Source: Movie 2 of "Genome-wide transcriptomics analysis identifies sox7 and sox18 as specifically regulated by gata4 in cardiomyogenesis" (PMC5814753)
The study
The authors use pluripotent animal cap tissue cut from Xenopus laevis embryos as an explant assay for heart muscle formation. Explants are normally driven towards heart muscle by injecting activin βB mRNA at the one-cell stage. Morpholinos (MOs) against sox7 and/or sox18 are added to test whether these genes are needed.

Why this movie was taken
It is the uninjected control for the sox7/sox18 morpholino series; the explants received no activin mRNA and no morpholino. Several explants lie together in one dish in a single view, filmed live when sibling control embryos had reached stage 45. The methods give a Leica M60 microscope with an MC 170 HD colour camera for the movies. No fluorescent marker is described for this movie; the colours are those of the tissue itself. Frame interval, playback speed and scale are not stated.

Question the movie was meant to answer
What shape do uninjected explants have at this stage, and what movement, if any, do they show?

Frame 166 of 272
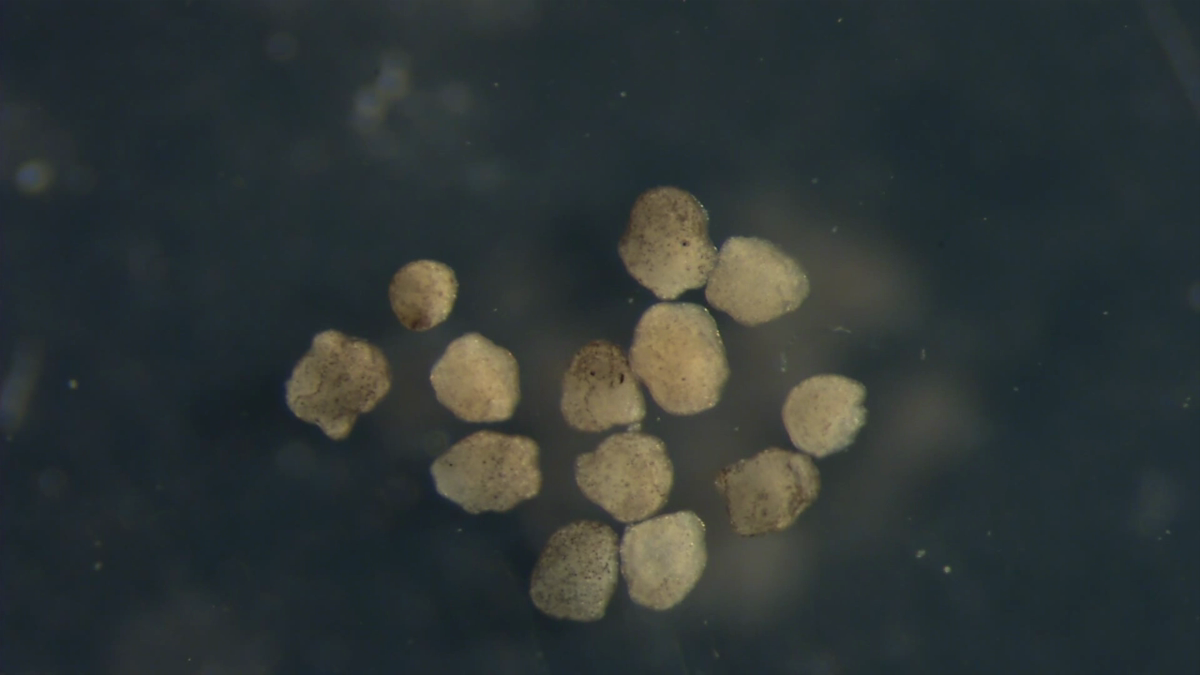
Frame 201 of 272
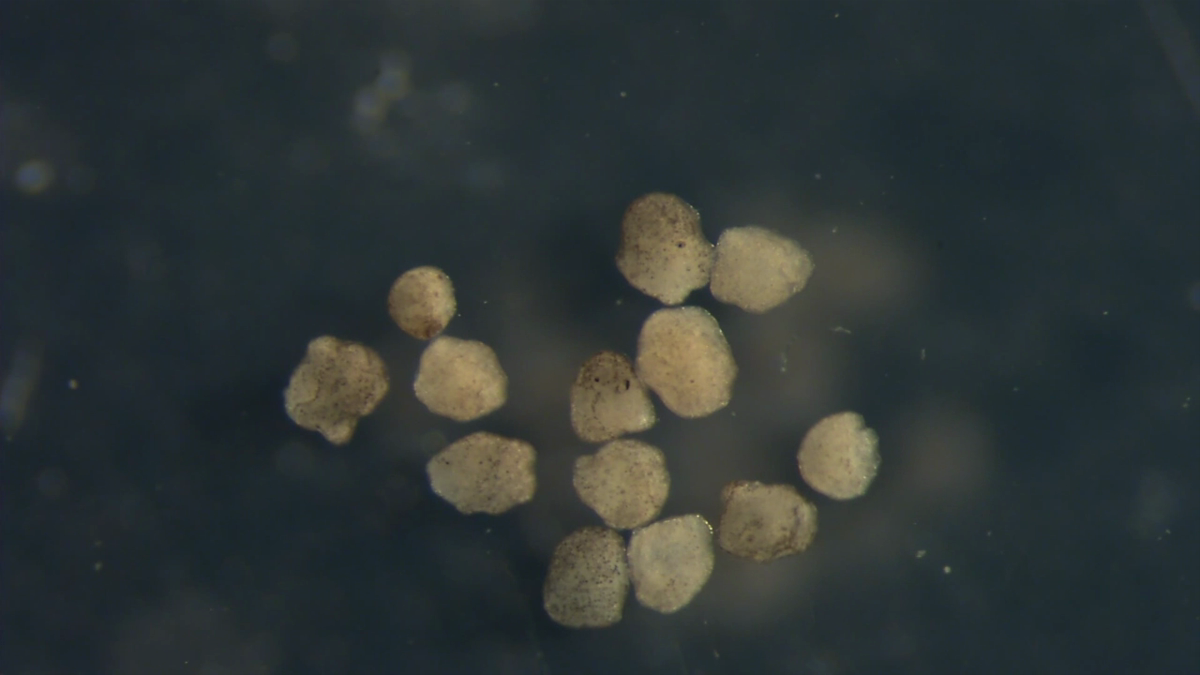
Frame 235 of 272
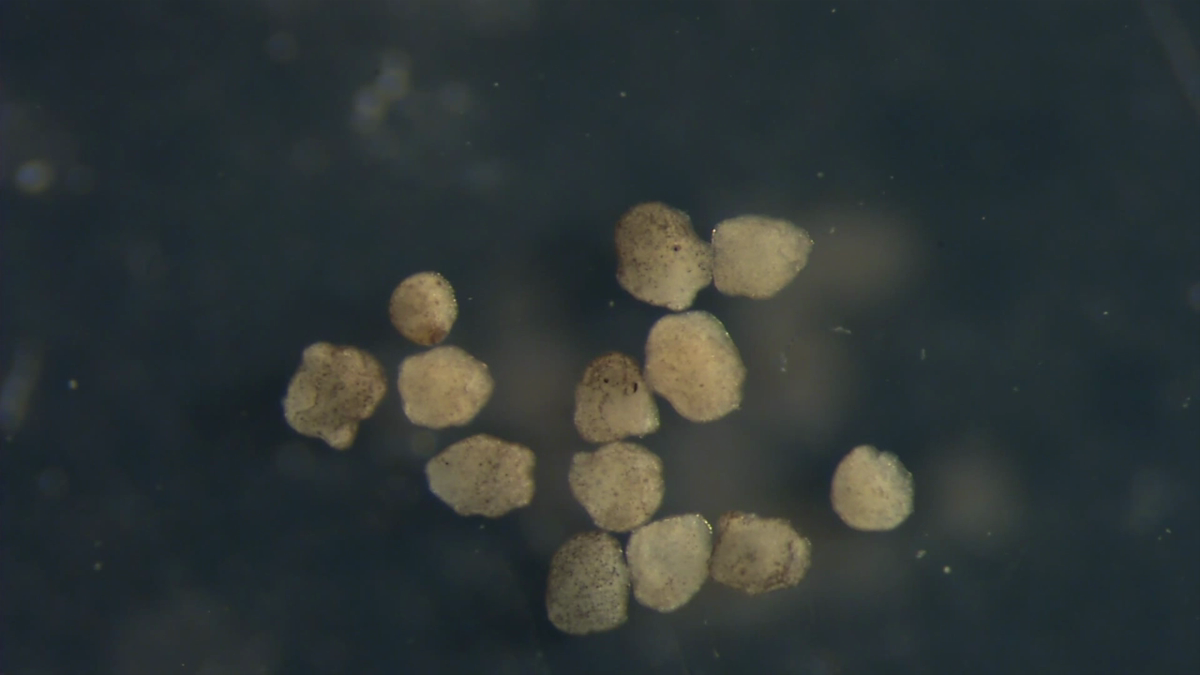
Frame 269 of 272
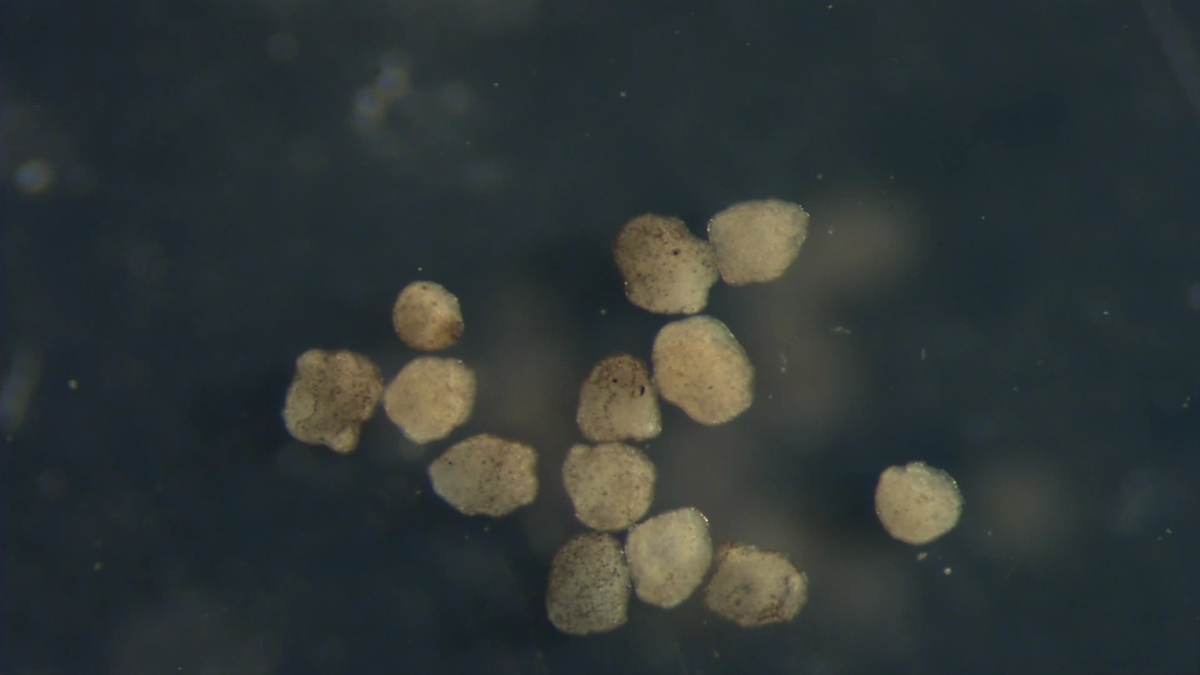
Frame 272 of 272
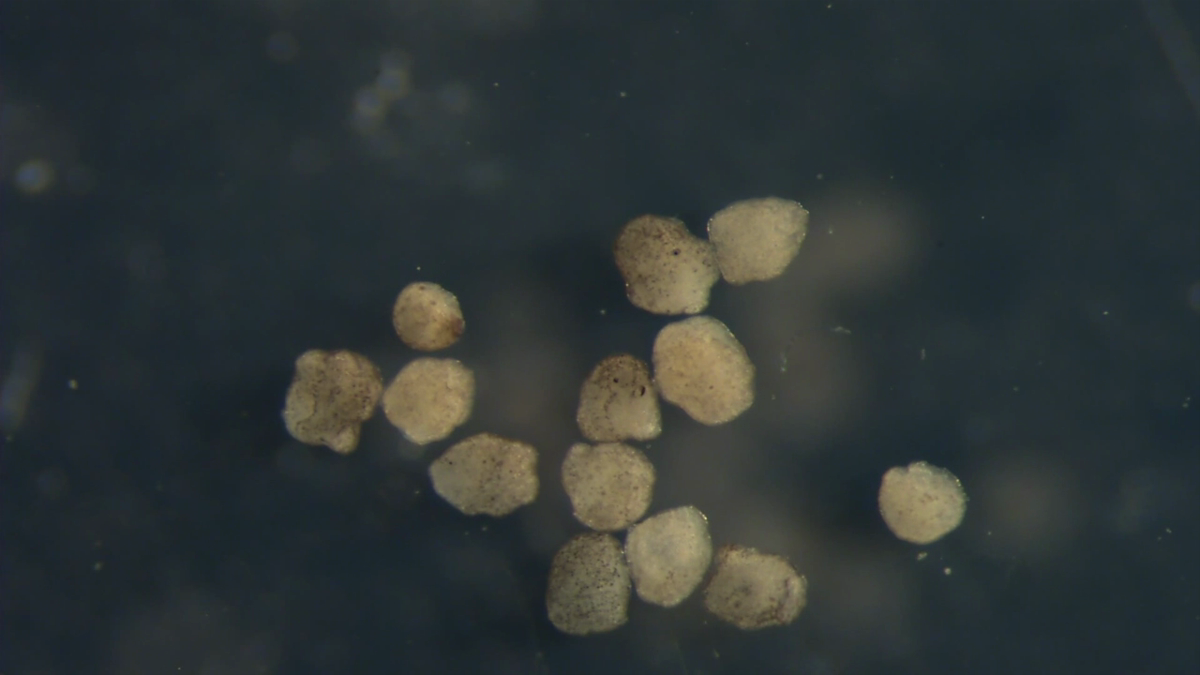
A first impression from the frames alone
The free cap behaves like a circle swimmer: its direction of travel turns with its body. Seen in frames: once nothing touches the cap, its path is an arc, not a line. Estimated from contact-sheet positions, its heading swings by roughly 40 degrees between the 202-225 and 248-272 segments. That is close to 0.8-0.9 degrees per frame, and the sense is the same as the body's spin. The notes put the body's turn at about 27-28 degrees per 34 frames, or about 0.8 degrees per frame. Inference: thrust and torque are both fixed in the tissue, as expected from an uneven, persistent ciliated surface. A uniform current or a tilted dish would keep the heading fixed in the dish while the body spun. This is stronger evidence for self-propulsion than turning alone. The arc radius looks close to one cap diameter, so a longer film should show it looping. Limits: one cap, a short arc, and cilia not visible.

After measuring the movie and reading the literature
Frog skin explants steer along curved paths
In one dish of untreated frog embryo explants, a free ball of tissue glides along a circular arc and its direction of travel turns at almost the same rate as its body, as expected of a self-propelled swimmer with an off-centre push.

First, what could not be tested: cilia are not visible, no cap has its cilia blocked, and no cap makes a full free turn. The cause is therefore inferred. One test of a wider idea came out against it, below.

An untreated frog animal cap becomes a ball of skin-like tissue. Of 13 such balls in this control movie, three have a free stretch long enough to ask whether travel direction turns with the body. Two clearly do, and the third does so loosely.

The named cap follows a circle of radius 86 pixels, about one cap diameter, to 0.11 pixels over frames 202-272. Its heading turns at 0.92 degrees per frame and its body at 0.86-0.87, in the same sense, at a steady speed near 1.4 pixels per frame. The slope of heading on body angle is 1.12. It is 1.13 for the small dark cap and 0.71 for the upper cap, whose neighbours lie within about 10 pixels. When the named cap touches others the relation breaks (slope -1.5), and most touching caps show no consistent lock.

The strongest rival is an eddy, which would turn a passive body and its path together. Four of four trackable particles near the arc disagree with a solid-body eddy, but their depth is unknown, so a small local eddy remains possible. The cap also began the film elsewhere, moving the opposite way, with almost the same heading-to-body angle. Image registration gives 229-237 degrees early and 215-222 late; the rim notch gives 105-114 in frames 1-24 and 98-111 in frames 169-204. Rolling round the neighbour is rejected because the arc bends away from it.

Body-fixed thrust and torque explain the named cap best, at about 85%. Cilia are the likely motor from established knowledge of this tissue. Some out-of-plane roll is present.

I also asked whether the cap leaves the group when its thrust turns outward. It does not fit: at separation the predicted thrust still lay 35-45 degrees from the neighbour's direction. Only retention of thrust direction through the jam survives, in one of one cap.

The five other movies cannot test the coupling, since their crowded, activin-treated explants barely move.

The paper reports only the absence of rhythmic movement and scores 0/50 beating; Figs 1-3 show no gliding. Nearest in print are motile biobots from the same Xenopus tissue, moved by multiciliated cells, some on circular paths; basal Xenobots rotate and arc. What is left as new is a direct heading-to-body measurement in ordinary caps. The behaviour is real, well explained and already known.

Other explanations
1. Uniform current, tilt or stage drift (under 3%): would not turn heading with body; dish specks are static and outlying tracers move steadily outward at about 0.1-0.16 px/frame.
2. Passive body carried in a rotating eddy (about 7%): the serious rival, since solid-body rotation turns heading and body together. Against: 4 of 4 trackable particles near the arc disagree with a solid-body eddy (47 px from centre: 0.18 px/frame seen, about 0.7 predicted; 121 px: 0.58 seen, about 1.8 predicted; 210 and 220 px: 0.03 seen, over 3 predicted), and the same heading-to-body angle held at frames 1-24 elsewhere. Limit: depth unknown, some particles may rest on the dish, and a small local eddy is not excluded.
3. Rolling round or being pushed by the speckled cap (about 4%): that orbit would curve towards the neighbour, but the arc curves away, and speed does not fall as the gap reaches 92 px. Contact does shape the path before about frame 190.
4. Centroid, registration or repeated-frame artefact (under 1%): residual 0.11 px; notch agrees; repeats affect both rates equally.
5. Muscle-driven motion (under 1%): smooth gliding, and the paper scores 0/50 uninjected explants as beating.

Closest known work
Nearest: PMC13185861 (opened, passages): biobots and neurobots from stage 9 X. laevis animal caps, moved by multiciliated cells; tracked neurobots include circular or oval trajectories of near-constant diameter. Same tissue source and behaviour. In the passages read, position was tracked but heading was not compared with body angle.
PMC12015265 (opened, passages): basal Xenobots from animal caps show 'characteristic rotational motion', and linear/arcing motion after vibration.
PMC12467051 (opened, passages): human airway CiliaBots in loop-like paths; translation, body rotation and curvature = rotation/speed measured. Same kinematics, different tissue.
PMC10811512 (opened, passages): anthrobots sort into circular, linear and curvilinear movers; different tissue.
PMC8670470 could not be read.
Left as new: only a direct heading-to-body measurement in ordinary uninjected caps, 3 caps in one dish.

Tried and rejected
Escape when thrust points outward: rejected, see novel case. In the jam, predicted thrust did point within 0-27 deg of the touching neighbour in frames 13-72, as jamming would need, but in frames 73-96 it was 39 and 63 deg off, and travel direction then differed from predicted thrust by tens of degrees.
Circle radii printed in a check (about 1010 px) included the area column by mistake; refitted in a check. First script failed on an import.
Constant spin through the movie: rejected, spin varies from 0.1 to -1.4 deg/frame while in contact.
Common swinging current, because the three free caps start with similar headings (206-226 deg): rejected, other caps move differently, the speckled cap turns the opposite way, and tracers do not swing.
Coupling in all 13 caps: rejected.
Notch angle for the whole movie: detector jumps between features, so used only in stretches.
Gliding as a property of untreated versus activin-treated tissue: not claimed, treatment and crowding are confounded.

